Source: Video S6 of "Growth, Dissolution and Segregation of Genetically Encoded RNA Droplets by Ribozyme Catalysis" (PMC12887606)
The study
The authors build synthetic, cell-free droplets from four-arm RNA nanostars transcribed from DNA templates, and test whether ribozymes that cut chosen RNA sequences can control how the droplets behave. Single droplets are trapped in light-polymerised hydrogel cages with side inlets, so that reagents can be flushed in.

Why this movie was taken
The droplet contains two nanostar types designed not to bind each other, DrA and DrB, plus a linker RNA able to bind both (DNA template ratio 1:2:1, DrA:linker:DrB). The linker carries a target site for the hammerhead ribozyme; transcribed ribozyme is added at time 0. Red: DrA (malachite green aptamer and dye). Blue, shown as cyan: DrB (Broccoli aptamer and DFHBI-1T). Overlap looks white; grey is brightfield. One confocal view shows a rectangular cage. Frames are 45 s apart until about 1 h 4 min, with an 80 s pause after 14 min 15 s to seal the chamber; later spacing is not known here. The printed clock runs from 00:00:00 to 18:04:05. Scale bar 50 µm.

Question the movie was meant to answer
How do the shape of the droplet and the distribution of its two RNA components change, if at all, after the ribozyme is added?

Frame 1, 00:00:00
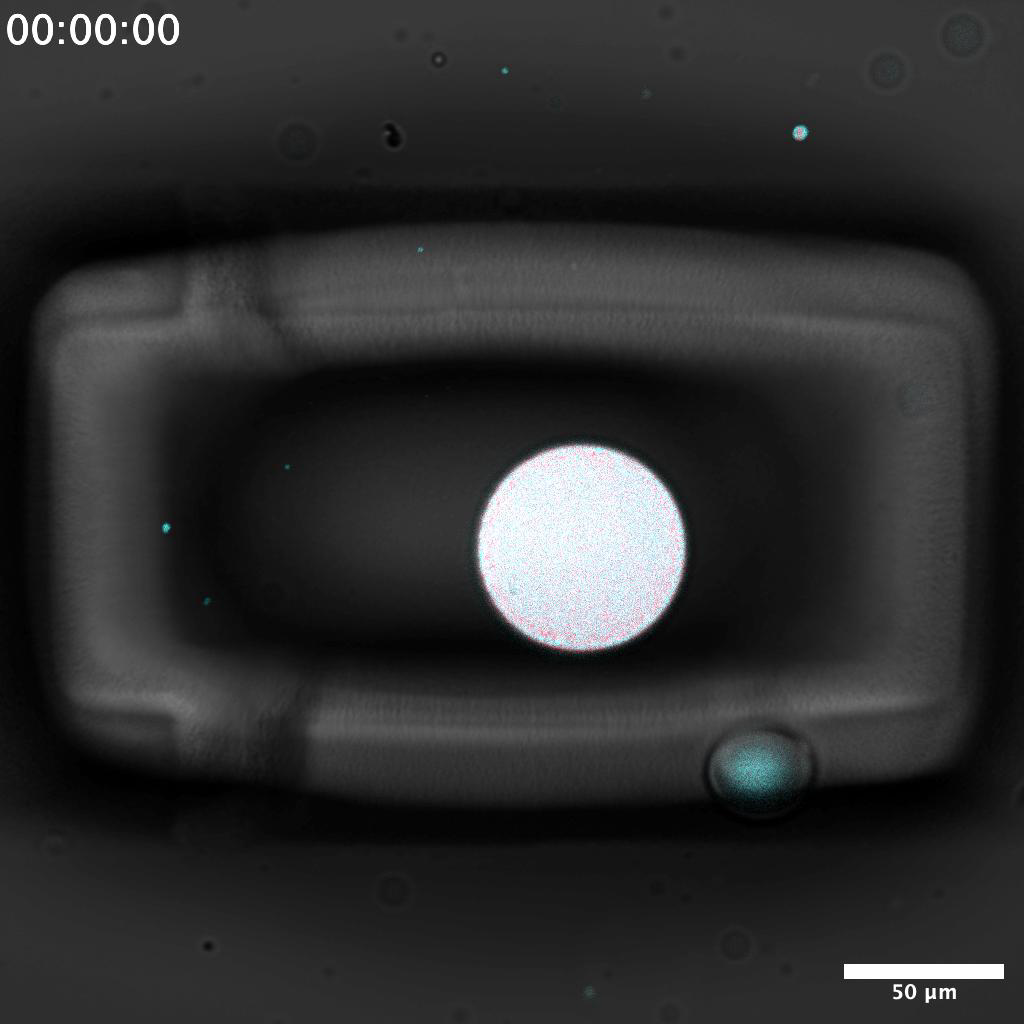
The trapped droplet is a condensate built only from RNA. Four-arm nanostars base-pair through their arm tips into a network that is held by many weak, reversible contacts, so it separates from solution yet can flow like a liquid. DrA and DrB carry tips designed not to pair with each other, and would be expected to form separate phases on their own. The linker RNA binds both, so it should act like a compatibilising surfactant or, at this high ratio, a full mixing agent. It is also the weak point: the hammerhead ribozyme can bind its target site and cut the bridge between the two types. The experiment asks whether losing these bridges lets DrA and DrB demix.

At time 0, the linker is evidently still doing its job. The malachite green signal of DrA and the Broccoli signal of DrB overlap throughout the droplet. Only faint DrA-leaning flecks appear just inside the rim; slight unevenness of this kind was also seen in linker-mixed DNA droplets and was not needed for demixing there (PMC11350047). Both signals lie near the top of the display range, which could hide weak differences, and the finer speckle is probably detector noise. The droplet is about 65 µm across with a smooth circular outline, as expected when surface tension rounds a liquid, though one frame cannot prove fluidity. It sits free of the cage walls, with the side inlets giving ribozyme access. A second droplet lies over the wall, apparently out of focus, so its DrB-dominated signal says little about composition.

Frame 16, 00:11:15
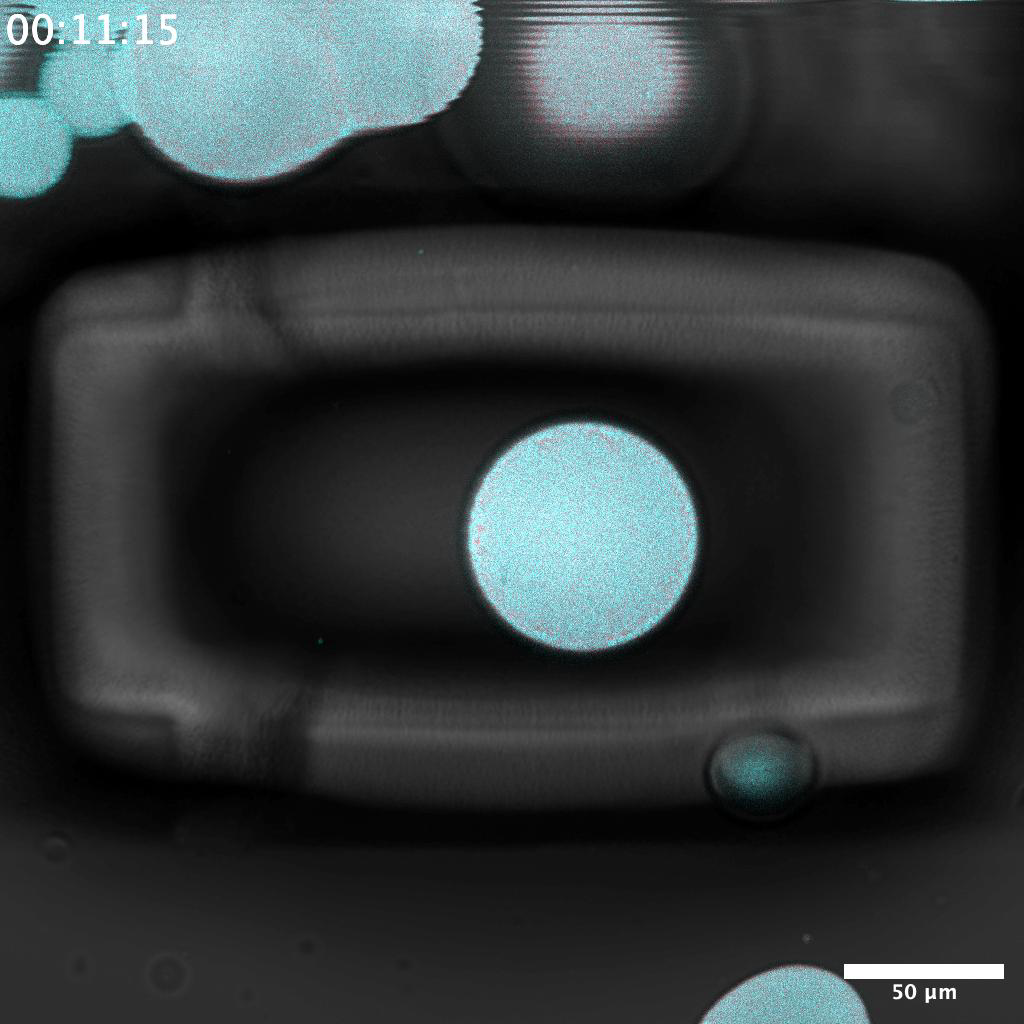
The droplet is swelling while DrA and DrB remain mixed through its interior. Its diameter grows from about 65 to 72 µm, nearly all after 6 min, and its outline stays smooth and round. If it remains spherical, that is roughly a third more volume, though settling or a focus shift could account for part of it. No fusion of the trapped droplet is seen, so uptake of water, ions and perhaps ribozyme into a loosening network is more likely. Linker cuts would lower the cross-link density before enough bridges are lost for demixing. A buffer change could do the same, but in a companion recording a droplet whose own nanostars are cut by the hammerhead ribozyme also swells, from about 63 to 73 µm in 8 min.

The malachite green signal falls relative to Broccoli throughout the droplet, slowly at first and faster once swelling starts. Droplets that arrive outside the cage from 6 min, probably carried by flow, show a similar drift. Dilution by swelling probably contributes, as the cut companion droplet also dims by about half; bleaching or dye loss could add to it, so it is not evidence that DrA has left. By 9–11 min a few DrA-rich flecks just inside the rim become more distinct. Cleavage is plausible here, but not yet demonstrated.

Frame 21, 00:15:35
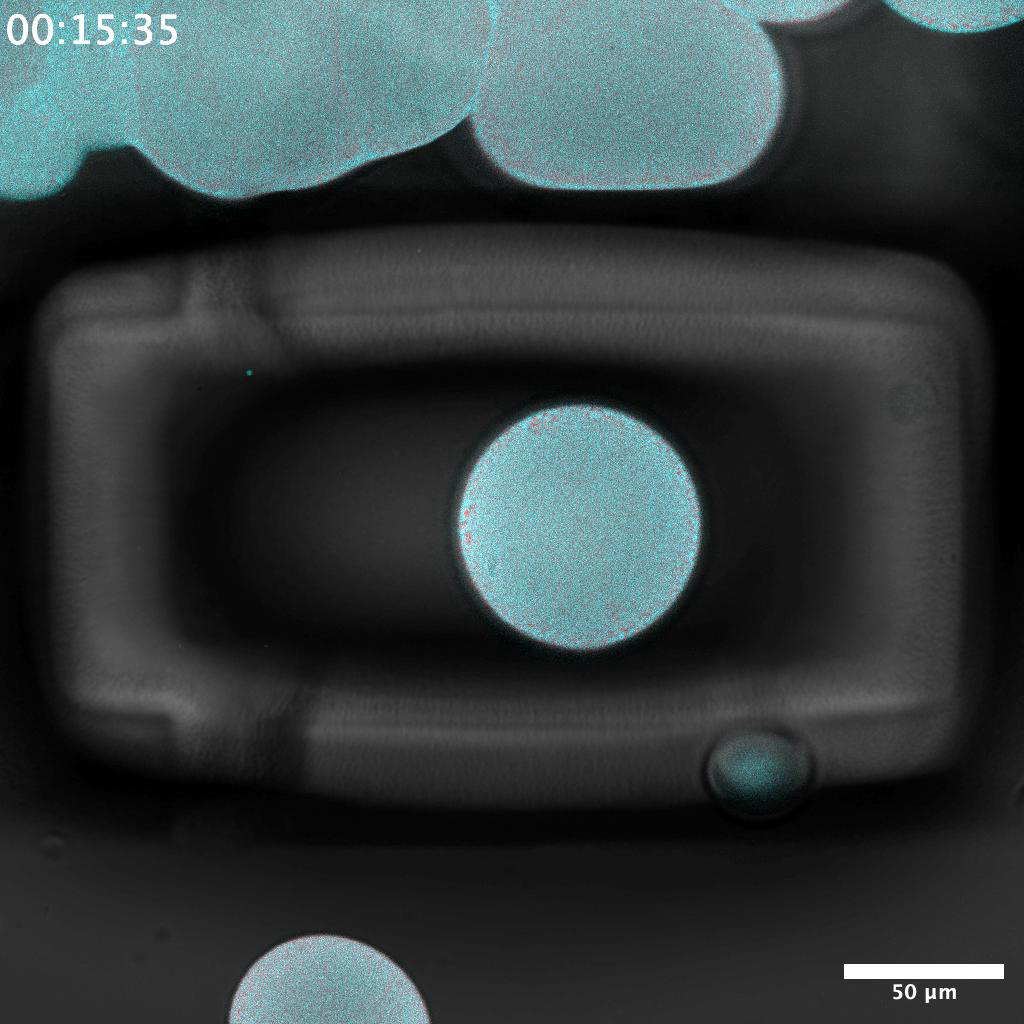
The trapped droplet is probably starting to demix, and it begins at its periphery. Small DrA-rich patches, where the malachite green signal outweighs Broccoli, persist and become clearer just inside the left and upper rim, while the interior stays mixed at this resolution.

A rim-first pattern fits ribozyme entering from the solution and cutting the outermost linkers first, which frees DrA to pair with DrA. Alternatively, linkers may be cut throughout and domains simply nucleate more easily near the surface, where composition already looked slightly uneven; these frames cannot separate the two.

The droplet also keeps swelling, from about 72 to 75–76 µm (some 15–20% in volume if spherical), and stays round. Part of the last step coincides with the pause to seal the chamber, so a small shift of focal plane could add to it. The Broccoli signal now dims as well, which suits dilution of the network, though bleaching could contribute. Surface tension therefore still sets the overall shape, even as the internal network appears to lose its bridges.

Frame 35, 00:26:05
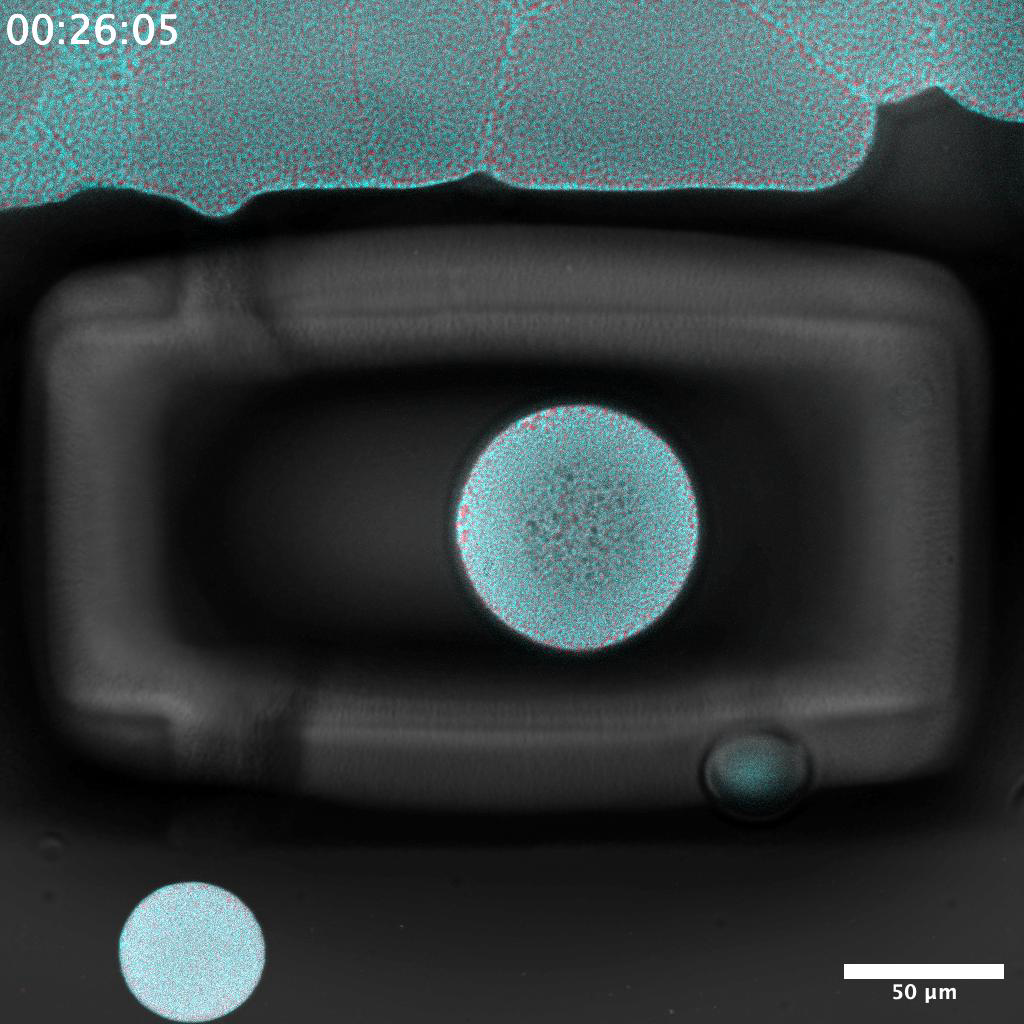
Demixing has now spread from the rim through the trapped droplet. DrA-rich patches at the periphery are larger and more distinct, and by about 24 min the interior has broken into a fine mottle of DrA-rich and DrB-rich spots. Such a closely spaced pattern throughout probably means that enough linkers have been cut for the mixture to become unstable everywhere, rather than at a few nuclei; DNA-nanostar droplets that lose a bridging linker are described as separating by spinodal decomposition (PMC11350047). The neighbouring droplets pressed together outside the cage mottle too, most clearly along their seams and edges, so surfaces seem to favour domain formation.

Dark spots low in both signals also appear at the droplet's centre. They are probably solvent-filled pockets left as the network rearranges, although scattering by the new domains could dim the interior too.

Swelling has stopped near 76 µm and the outline remains round. A smaller droplet that drifts in just before 24 min is still nearly uniform and has a stronger malachite green signal, perhaps because of less ribozyme exposure. Bleaching is a weaker explanation for the dimming of the trapped droplet, because uncut DrA droplets in a companion recording keep their malachite green signal for 22 h.

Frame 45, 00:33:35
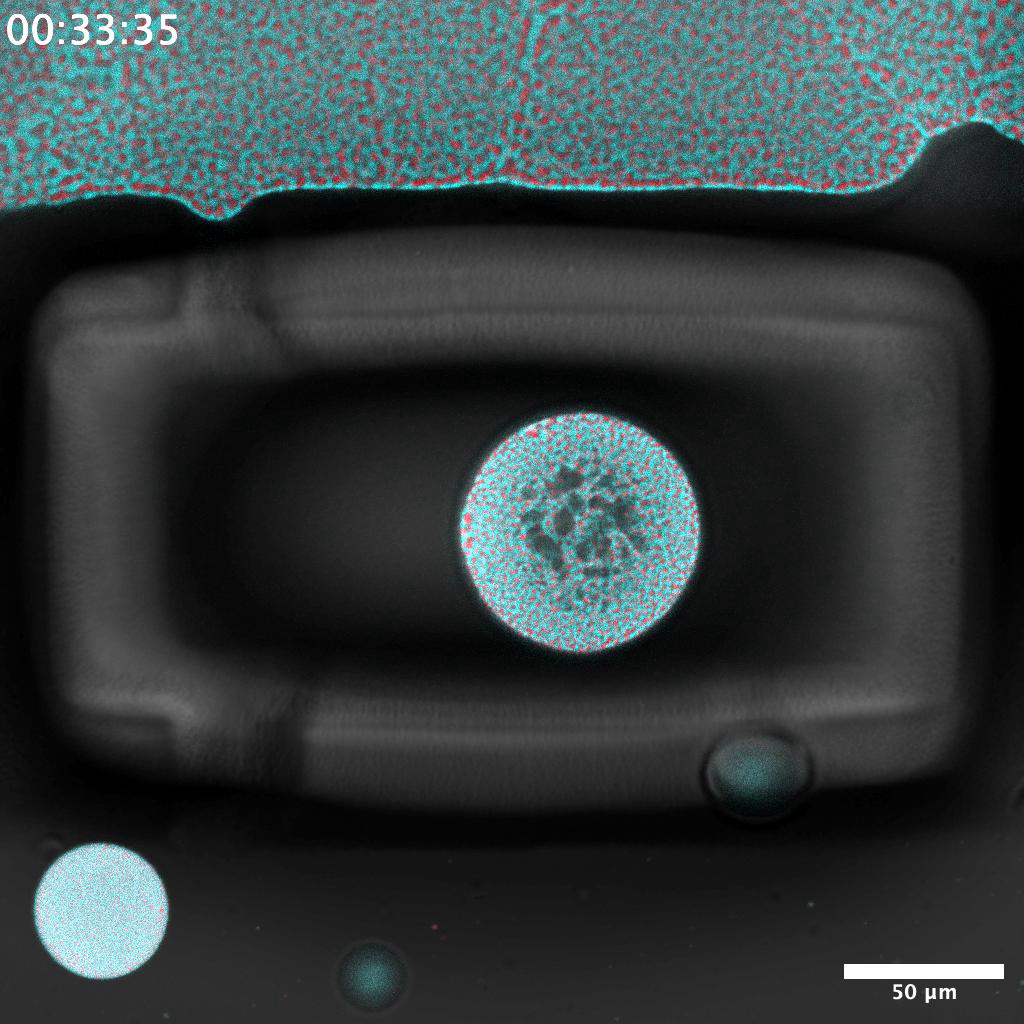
The DrA-rich and DrB-rich domains are now coarsening, so the RNA must still be mobile enough to rearrange. In the trapped droplet the fine mottle resolves into clearer patches, and in the droplets outside the cage the domains grow to a few micrometres, with DrA mostly as spots and short strands within a connected DrB-rich network. Merging of domains and exchange between them would both lower the cost of the interface; individual mergers cannot be followed here. DrB also forms a thin, continuous skin on the outside droplets, with DrA just beneath, so DrB probably faces solution at lower energy.

The central dark spots widen and join into irregular, sharp-edged gaps, which weakens my scattering explanation. Trapped solvent is likelier, although local detachment from the chamber floor could look similar if the focal plane is low.

The trapped droplet stays round and may shrink slightly. The small drifting droplet remains nearly mixed, with faint DrA flecks at its edge, so demixing is not synchronous.

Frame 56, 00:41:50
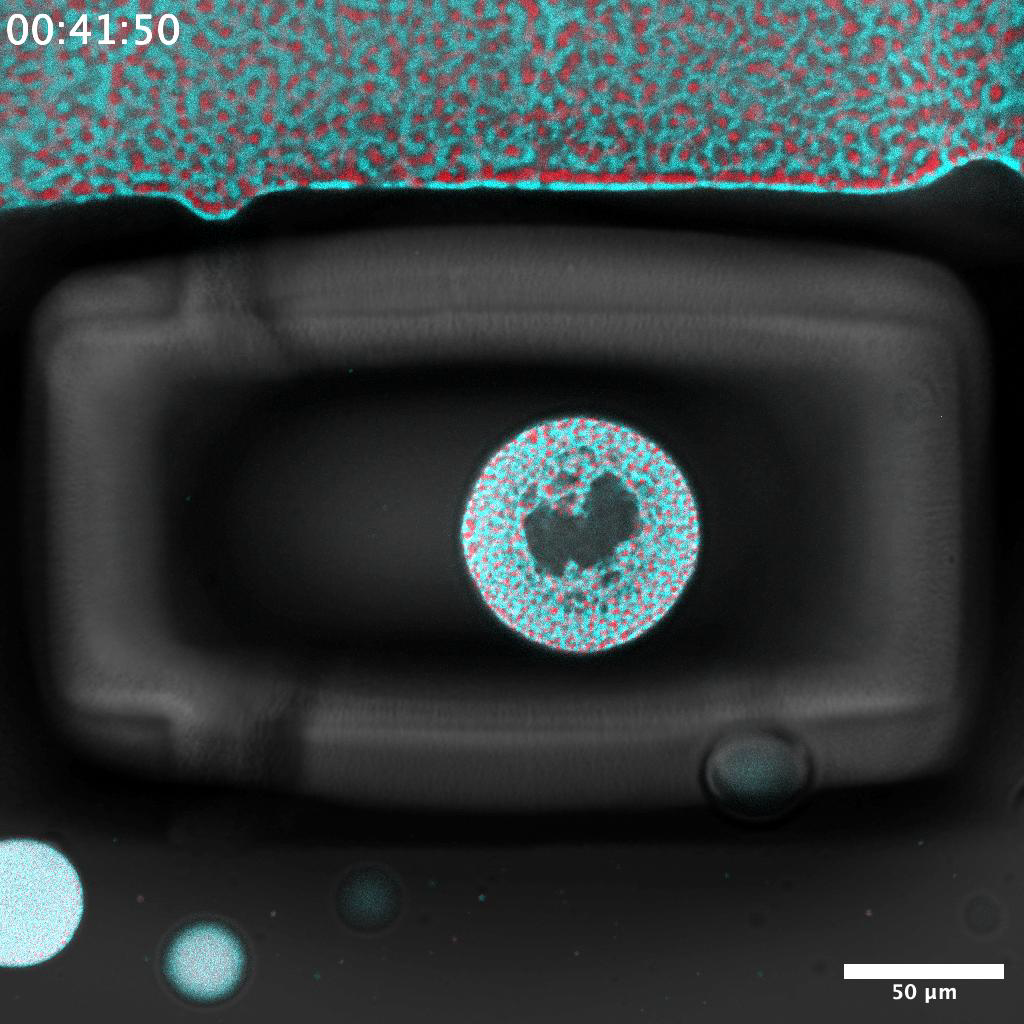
The trapped droplet is separating on two scales: DrA from DrB, and RNA from solvent. Its central gaps joined stepwise, mostly between about 36 and 40 min, as the RNA strands between them broke or retracted, leaving one lobed cavity about 38 by 25 µm with a few small gaps around it. Merging into a larger, rounder-lobed space suggests that RNA still flows and interfacial tension is removing internal surface. The outer diameter shrinks only slightly, to about 74 µm, so the cavity probably collects solvent squeezed from a condensing network. Osmotic pressure from trapped cut linker is another possible drive, as proposed for vacuoles in DNA-nanostar droplets cut by enzymes (PMC10275875). A dome lifted off the chamber floor would still look similar in one plane, but in a companion recording a droplet cut by the hairpin ribozyme forms round internal vacuoles that fuse into one large cavity, which makes an internal vacuole likelier here.

Around the cavity, DrA and DrB patches enlarge and sharpen. In the droplets outside, DrA domains reach roughly 3–5 µm, and DrA thickens into longer bands beneath the DrB skin. The DrB-rich seam between those droplets fades, which suggests fusion, though coarsening could simply hide it.

The small drifting droplet, and another arriving after about 38 min, still look mixed, consistent with differing ribozyme exposure.

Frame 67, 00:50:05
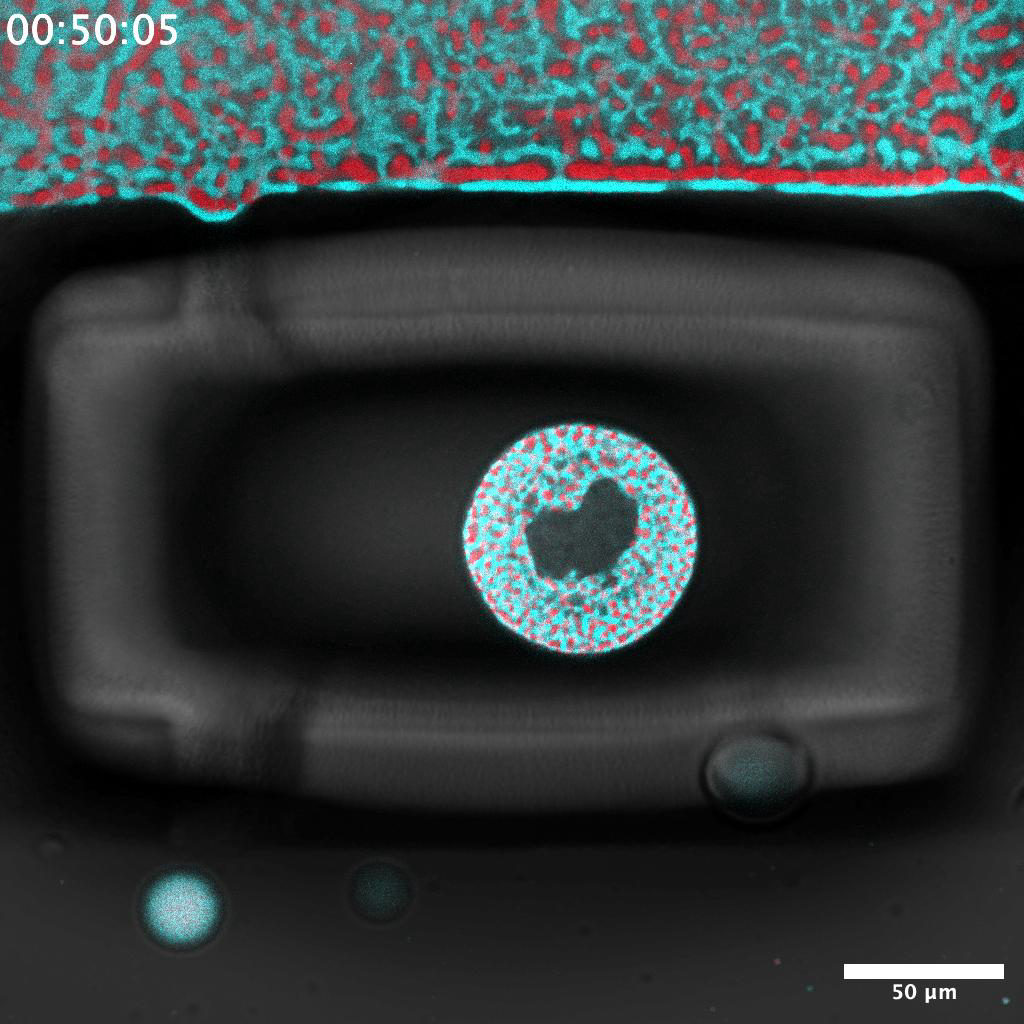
Coarsening now dominates, and it is most advanced in the large RNA body outside the cage. DrA domains fatten to roughly 4–6 µm, and the DrB-rich network opens into fewer, branched strands with dim pockets between them, probably solvent. The DrA band beneath the DrB skin thickens to about 6 µm, and its segments merge into stretches tens of micrometres long. In polymer blends, a surface that prefers one component sets up similar alternating layers, which would explain this order at the rim. The DrB skin thickens too but is no longer unbroken: a small gap shows by about 44 min, and wider ones by 48–50 min, as if the film is beginning to break up into strips. The cleft at the right of this body also fills in, mostly after about 45 min, supporting the earlier suggestion of fusion, or at least fluid spreading.

In the trapped droplet, DrA and DrB patches sharpen more modestly. The cavity stays near 37 by 27 µm while its outline smooths and the small gaps above it disappear. The outer diameter falls slightly, to about 73 µm, consistent with a slowly condensing network.

The smallest drifting droplets still show no resolved domains; the larger one leaves the field.

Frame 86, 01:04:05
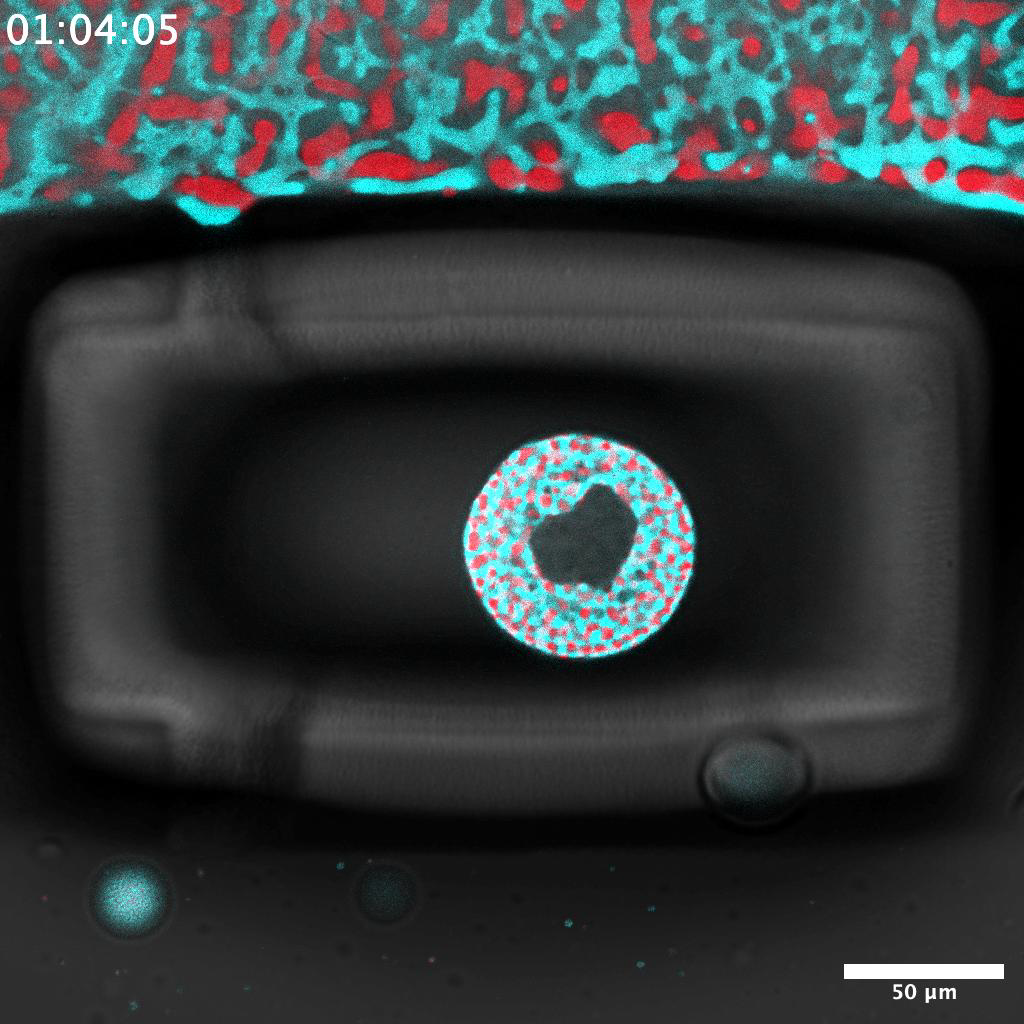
DrA and DrB are coarsening fast enough in the large outside body to undo its layered rim. From about 52 min the gaps in the DrB skin widen, and the DrA band beneath it breaks into separate blobs. By 58 min interior DrB reaches the edge through one of these openings, and by 64 min DrA blobs also border the solution there. The layering was therefore transient, which weakens my claim that DrB at the surface is the lower-energy state. The DrB network thickens into fewer struts, DrA bodies reach about 8–15 µm, and the dim, probably solvent-filled pockets widen, as if few linkers still tie the two RNAs together.

The trapped droplet lags, with domains of only about 2–4 µm. Less ribozyme reaching it, and so more intact linker, could explain this, but so could geometry. Its cavity loses the deep notch and becomes rounder, from about 37 by 27 to 34 by 29 µm, with almost no change in its area. Rounding without shrinking is what slow relaxation by interfacial tension would give. The droplet's outline shrinks to about 71–72 µm.

The small drifting droplet still shows no resolved domains.

